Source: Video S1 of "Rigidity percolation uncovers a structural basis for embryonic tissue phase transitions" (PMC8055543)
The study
The authors combine micropipette aspiration, confocal imaging of cell contacts and network theory to ask how the material properties of the early zebrafish blastoderm are set, and whether they change around the start of morphogenesis.

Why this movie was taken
It is part of the basic description of wild-type embryos. A micropipette (35 µm inner diameter) is inserted into the central blastoderm, just below the outer enveloping layer, and a constant suction (150 Pa) is applied, then released. Bright-field, no fluorescent marker. Five rows, top to bottom, are embryos at t = −60, −30, 0, 30 and 60 min (blue, green, yellow, red, purple); t = 0 is the onset of blastoderm spreading. Left: embryo and pipette. Right: deformation d (µm), the distance the tissue covers in the pipette, against time (s); the whole curve is drawn from the start. Arrowheads mark the deformation over time until pressure release. Frames are 5 s apart; each row has its own clock, starting at 00:00 and running to about 4 min. Scale bar 100 µm.

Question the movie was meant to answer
How far and how fast does the central blastoderm deform under the same suction, and does this differ between stages?

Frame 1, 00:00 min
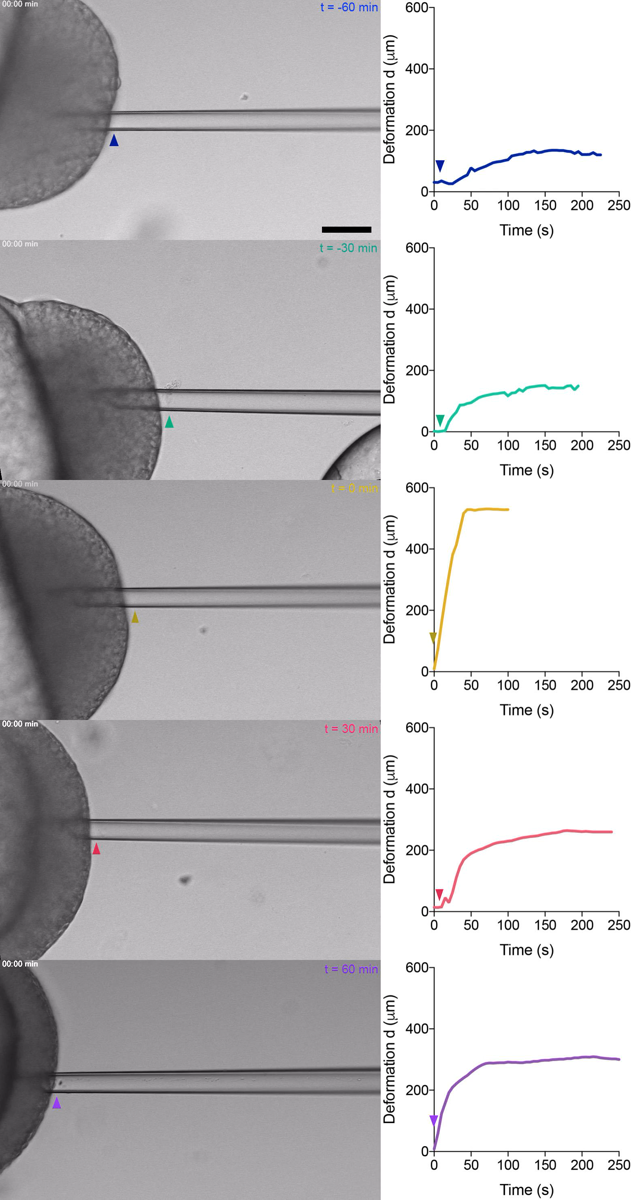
The zebrafish blastoderm is a mound of loosely packed deep cells sitting on a large yolk cell and covered by a thin epithelium, the enveloping layer. From other work, deep cells adhere through cadherin contacts, with interstitial fluid in the gaps between them, and around t = 0 the blastoderm begins to spread over the yolk as it domes. Spreading requires the deep cells to rearrange, so how easily they slide past one another matters.

Here the pipette tip lies beneath the enveloping layer, so suction will pull mainly on deep cells rather than on the stiffer surface sheet. Under constant pressure, an early fast advance would reflect mostly elastic stretching, and continued creep would reflect viscous flow as cells exchange neighbours. How strongly cells adhere, how many contacts they share and how tense their cortices are should all affect that flow.

For now the tissue is essentially undeformed at all five stages: the pipettes are clear outside the embryos, and the blastoderm outlines remain smoothly rounded around them. The dark yolk boundary is distinct at t = −30 and 0. The pre-drawn curves already set the question: deformation peaks near 530 µm at t = 0, against roughly 130–150 µm before and 260–310 µm after. Nothing in the resting tissue's appearance predicts that difference.

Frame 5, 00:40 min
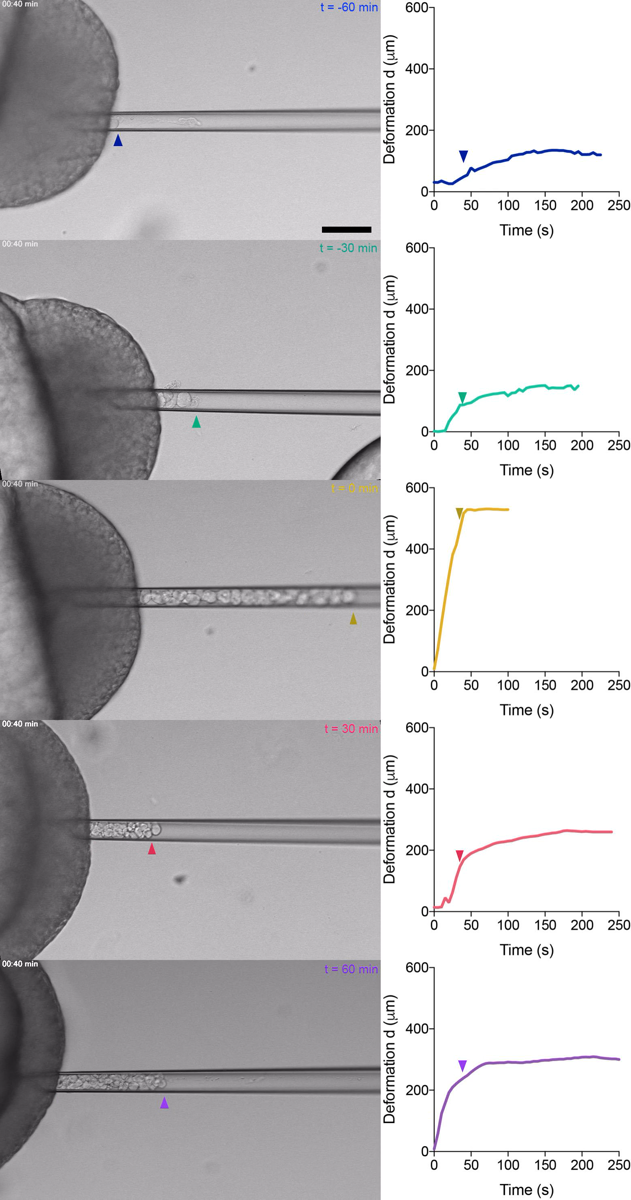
At the onset of spreading, the central blastoderm flows like a fluid. Within 40 s the t = 0 deep cells stream about 500 µm into the pipette at an almost steady rate, near 12 µm/s. That is many cell diameters, so my earlier elastic reading of fast early advance does not fit here: cells must be sliding past one another. Most travel as rounded bodies with gaps between them, suggesting few or weak contacts, although suction itself may open gaps; those just outside the embryo already press together.

At t = −30 only a few large cells have entered (about 90 µm). At t = −60 the intact tissue has barely yielded: by 20 s a thin strand of cell material, probably torn from a damaged cell, has run far ahead of it. Those large cells nearly fill the bore, so squeezing each one in may add resistance. Cell size cannot explain everything, though: at 30 and 60 min smaller cells form denser columns, yet reach only about 170 and 240 µm. The 30 min tissue started late, but the 60 min tissue entered promptly and is already slowing, consistent with cohesion and viscosity rising again after t = 0.

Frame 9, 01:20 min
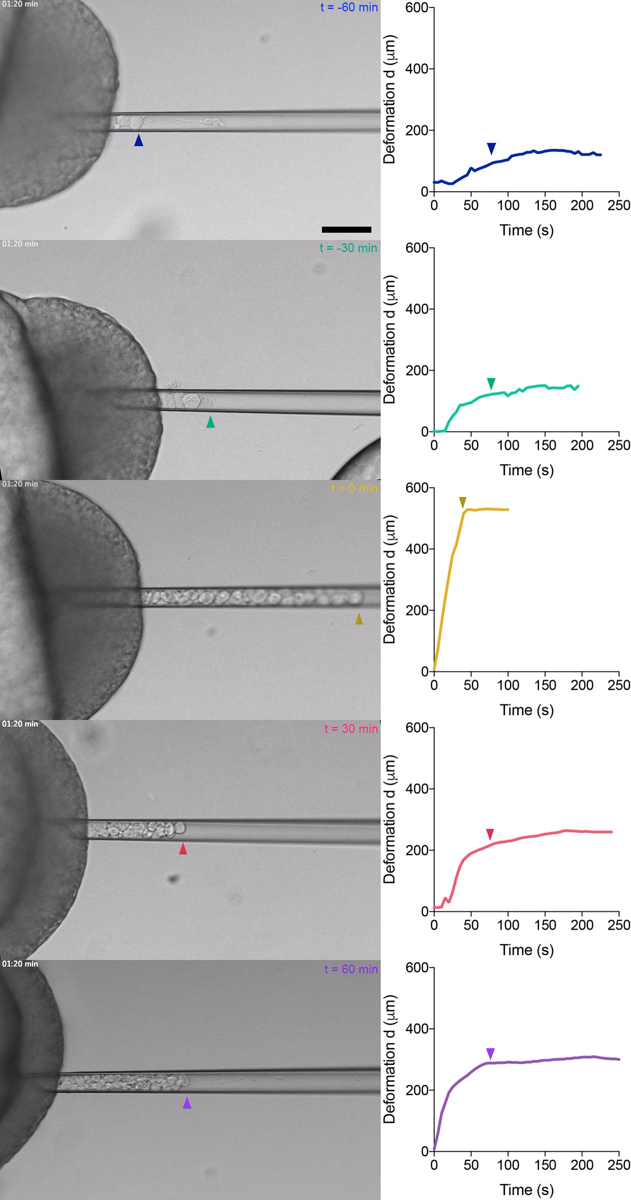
The two post-onset tissues have passed from quick entry into slow creep, as expected if their deep cells stay bound and can exchange neighbours only gradually. The 30 min column lengthens from about 170 to 220 µm behind one rounded leading cell that stays attached. The 60 min column gains about 50 µm and then nearly stops at 290 µm. That near-arrest suggests tissue resistance now almost balances the suction, though wall friction along a longer column could contribute.

Before onset, the tissue creeps too: large cells keep entering at t = −60 (roughly 45 to 95 µm), well behind the strand that ran ahead, while t = −30 gains about 35 µm. All four therefore average about 1 µm/s, roughly tenfold slower than the earlier t = 0 flow.

The front of the t = 0 column has advanced little further. Behind it, cells near the embryo still move forward by 10 µm or more and press into angular contacts, so the gaps seen during fast flow partly close. Its marker stopped around 40 s, so this stall need not mean the tissue has stiffened; 530 µm may understate its capacity to flow.

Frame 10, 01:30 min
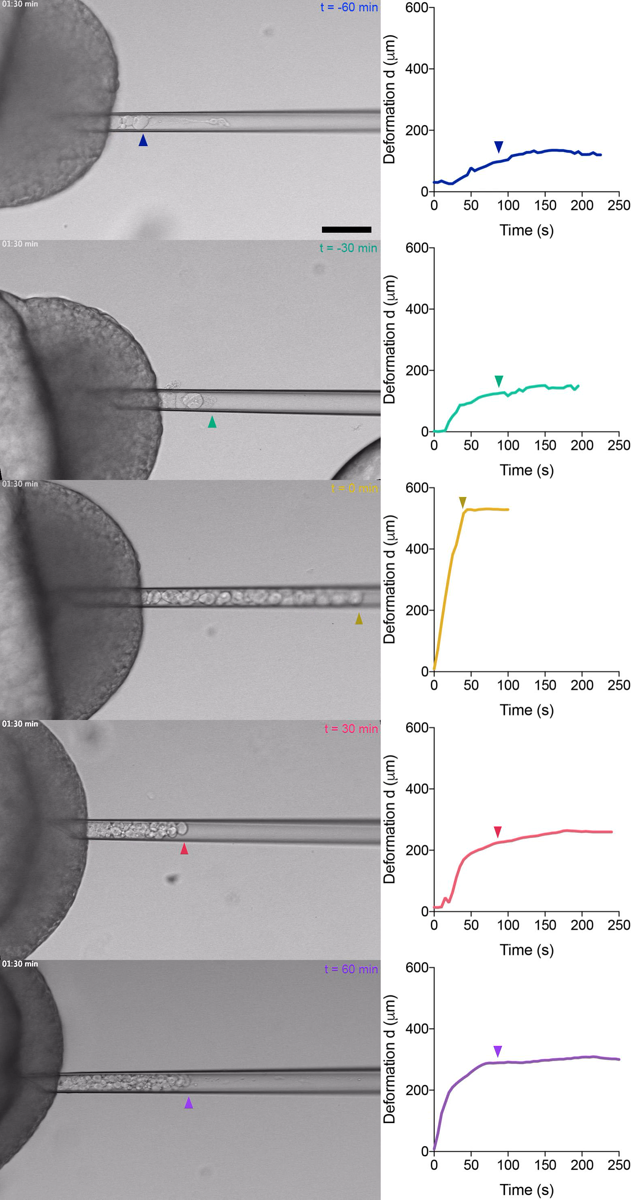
The tissues still being drawn in have changed little over these 10 s, and their creep differs between stages. Before onset, the large deep cells at t = −60 advance about 10 µm, keeping their earlier pace, while t = −30 gains only 2–4 µm. The 30 min column also advances only about 4 µm, and the 60 min column holds near 290 µm, so its near-arrest is not a momentary pause. The roughly 1 µm/s average therefore now describes only the youngest tissue.

At t = −30, one large rounded cell nearly fills the bore and hardly moves. Its marker follows ragged material ahead of it, probably a blebbing or damaged cell, so the measured value may slightly overstate how far intact tissue has moved.

The leading t = 0 cells neither advance nor recoil, and those near the embryo edge only about 2 µm further in. If their stopped marker means suction was released, the lack of recoil would favour lasting rearrangement over stored elastic stretch, although cells separated from the tissue, or held by the wall, would also stay put.

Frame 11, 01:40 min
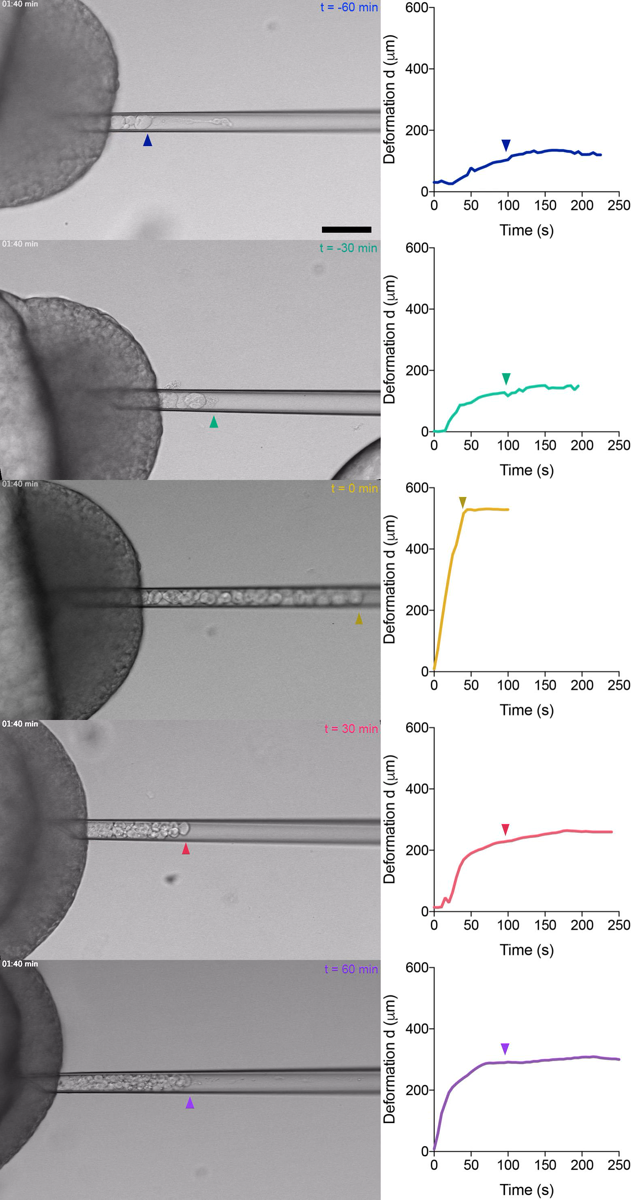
The four tissues still deforming all creep on, and none has clearly stopped. At t = −60 the large deep cells advance another 6 µm or so, while the t = −30 and 30 min tissues each gain about 4 µm, the latter behind the same rounded leading cell. The 60 min column shifts by 2–4 µm, close to reading error. These tissues are probably still coupled through cell contacts, so neighbours exchange slowly under the constant suction. Cell size and wall friction may also slow entry, especially before onset, when a cell nearly fills the bore.

The leading t = 0 cells hold their positions, and their curve stays flat from about 45 s to its end at 100 s. If suction was released when the marker stopped, about a minute without recoil makes it more likely that flow dissipated the strain as cells changed neighbours. The cells near the embryo now press against one another, and they still edge inward by about 2 µm, so they are not being pulled back. Wall adhesion, or detachment of the column from the blastoderm, remains an alternative.

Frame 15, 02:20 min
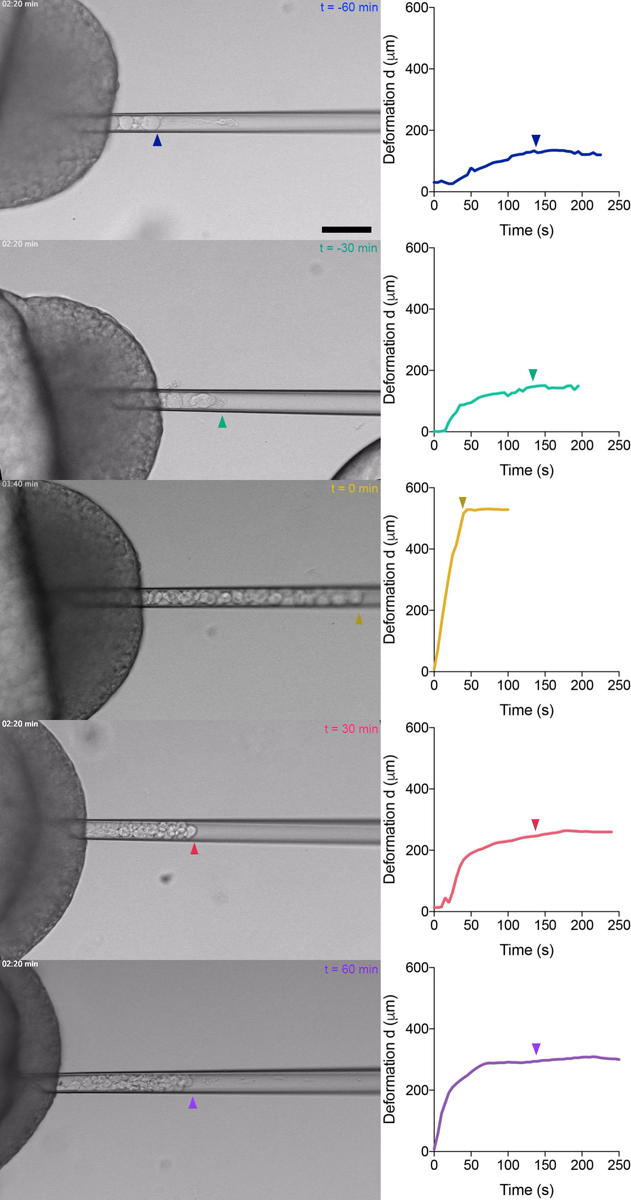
The deep cells at t = −60, −30 and 30 are still creeping under suction. Over 40 s, the front advances roughly 20 µm at t = −60 and about 15 µm at both t = −30 and 30, or around 0.4–0.5 µm/s. Sustained slow advance fits viscous yielding as bound cells gradually exchange neighbours, although a slow elastic response or slip along the glass could add to it.

The 60 min front gains only about 5 µm, while cells at the rear of its column move about 8 µm. Just outside the embryo, sharply outlined cells begin to thin out, leaving a paler zone behind the packed column. The column is therefore packing tighter as it slides, and may be losing its close link with the source tissue; cells there could also be stretched or out of focus.

At t = −30, the large intact cell and the ragged material ahead move together, so this gain reflects real tissue advance. The cell now looks more drawn out along the pipette; squeezing such a large cell probably slows entry. At 30 min, the packed column extends without the leading cell breaking away, suggesting persistent cohesion.

The t = 0 recording ended at its own 01:40 clock and adds no new evidence.

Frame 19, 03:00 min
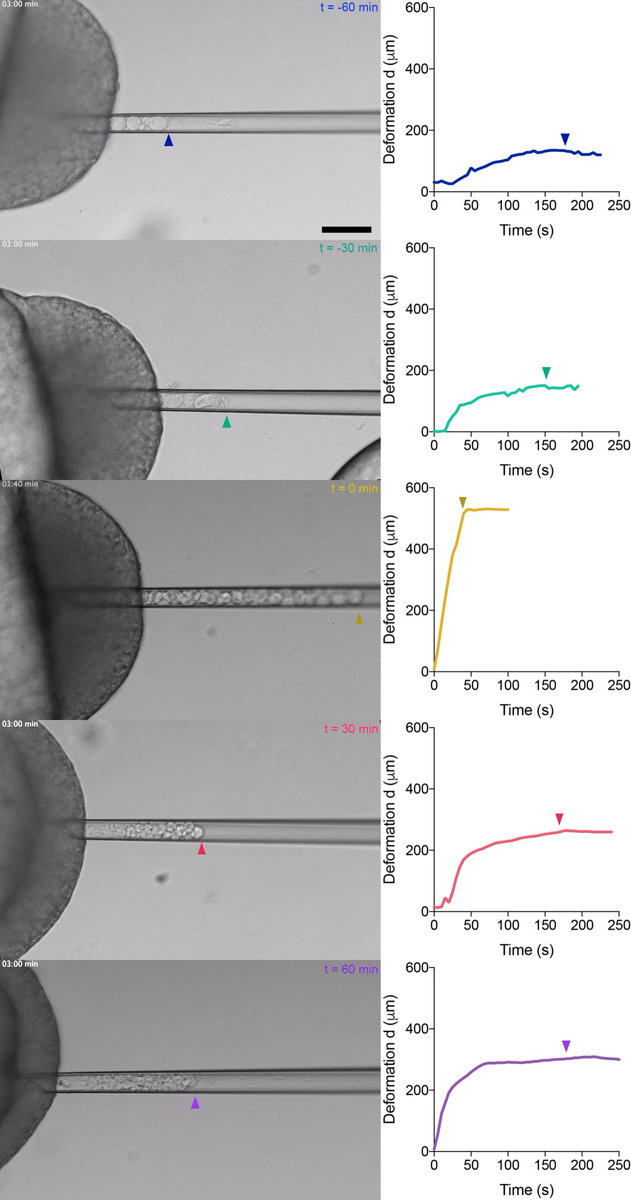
Suction has probably ended for the t = −30 tissue, and its deformation largely persists. Its marker stops near 150 s at about 150 µm. Over the next 30 s the front stays in place and the intact cell remains lodged in the pipette, spreading into the ragged material ahead of it. The curve falls by only about 5 µm, so little of the deformation springs back quickly. That fits deep cells having dissipated strain by slipping past neighbours, though a cell this large may simply be wedged against the glass.

At t = −60 the large deep cells advance about another 15 µm in file, so intact tissue is still entering, then come to rest over the last 10 s. The curve rises only about 5 µm and probably understates this; the thin strand far ahead hardly moves. The 30 min column gains about 15 µm with its leading cell still attached, and its curve is reaching its plateau near 260 µm.

The 60 min front gains about 8 µm and its rear about 12 µm, while the pale zone outside the embryo widens to some 40 µm. Its slow advance thus increasingly reflects the column sliding and packing rather than fresh packed tissue feeding in behind it.

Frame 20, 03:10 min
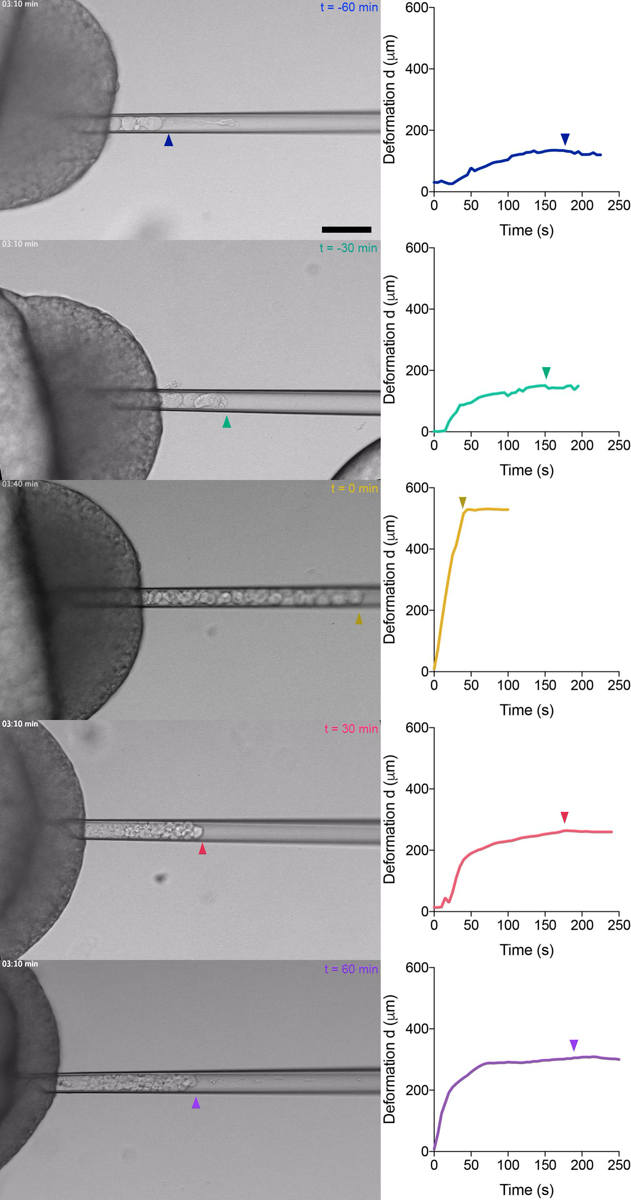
The youngest tissue has started to recoil, probably because suction was released when its marker stopped near 178 s. At t = −60 the large deep cells slide back about 10 µm toward the embryo as a linked group, and the curve begins to fall from its peak near 135 µm. That small, early return suggests some elastic strain was stored in cortices and contacts, while most of the deformation persists, as expected if cells slipped past neighbours or are held by the glass. The thin material far ahead hardly retreats with them, so it is probably a detached fragment.

At t = −30, the leading cell stays lodged near 150 µm, with only slight shape change and a shift of about 2 µm, so recovery there is close to undetectable.

The 30 min tissue has probably just been released too: its marker lags the clock near 178 s, and its packed column slips back about 2 µm from the peak near 260 µm with the leading cell attached. Almost no elastic return is therefore visible so far, though wall friction may hold the column. Only the 60 min column still advances, by about 2 µm.

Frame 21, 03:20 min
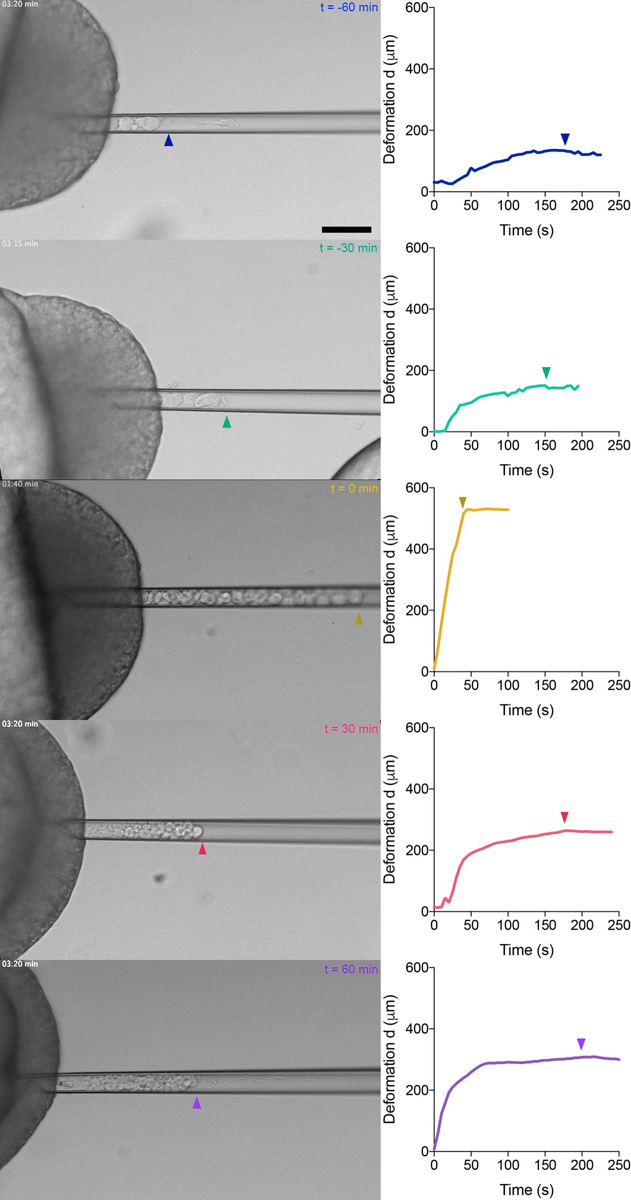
Only the 60 min tissue still appears to be under suction, and its deep cells have almost stopped yielding: the column gains 2–4 µm and nears its peak of about 310 µm. The pale zone behind it persists, with a cluster of small granules at the mouth but few sharply outlined cells, so the packed column may now be only loosely tied to the blastoderm.

The 30 min marker has stayed near 178 s. Its packed column holds near 260 µm with the leading cell attached. Because these cells look linked, the lack of further visible recoil suggests that neighbour slippage dissipated much of the strain, although friction with the glass could also hold a long column in place.

At t = −60, the large-cell group settles back about 6 µm more, consistent with slow relaxation of a small elastic component. The t = −30 cells do not measurably recoil before their recording ends at 03:15, about 45 s after their marker stopped; such large cells may be wedged.

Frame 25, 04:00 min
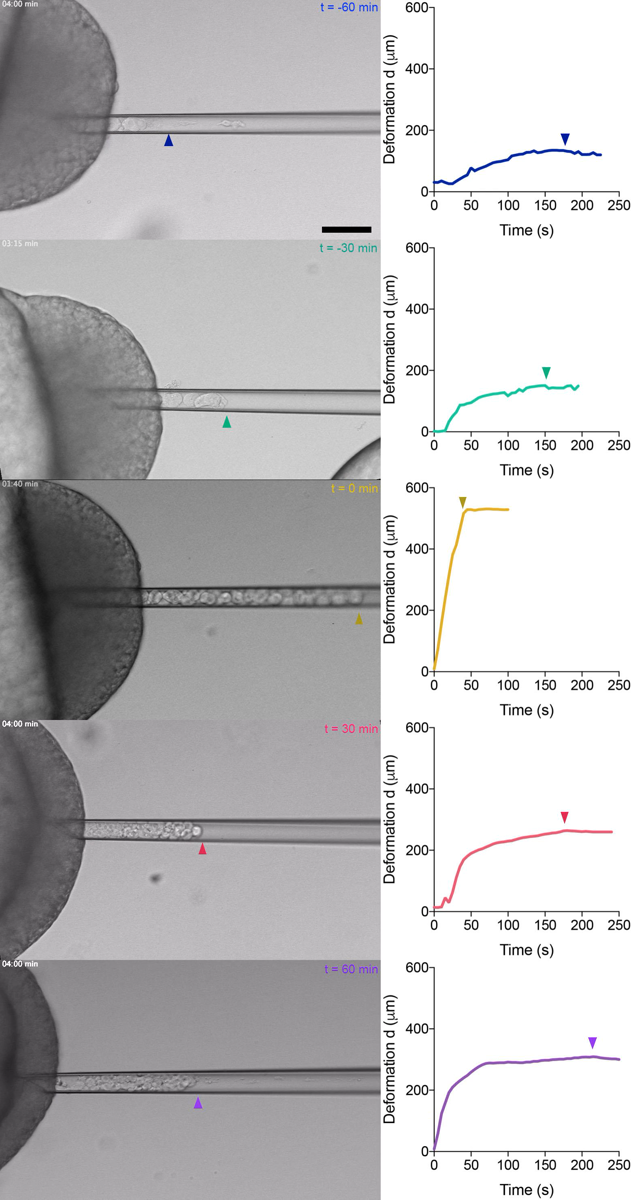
The youngest blastoderm keeps recoiling. The large t = −60 deep cells slide back another 20–30 µm, mostly in a sudden step during the last 10 s and more than the curve shows before it ends near 225 s. Tension in cortices and contacts probably pulls them back as a linked group, although cells losing their grip on the glass would look similar. The fragment drifts slightly the other way, so it is detached.

The 60 min tissue probably lost suction near 215 s, when its marker stopped. Between 03:40 and 04:00 its packed column retreats, by about 6 µm at the front and 12 µm near the embryo, partly closing the pale zone. A small elastic pull therefore still acts on the column, or fluid drawn in with it flows back. The 30 min column stays near 260 µm a minute after its marker stopped, so neighbour exchange probably dissipated most of its strain, though wall friction remains possible.

Across these five embryos, the blastoderm yields slowly before spreading, flows abruptly at its onset (about 500 µm in 40 s), and later enters fast but cannot sustain the flow. Other work also describes abrupt fluidization of the central blastoderm at this stage [PMC13278970], which would ease cell rearrangement during spreading. Reduced cell connectivity is a likely cause, but bright-field cannot show it.

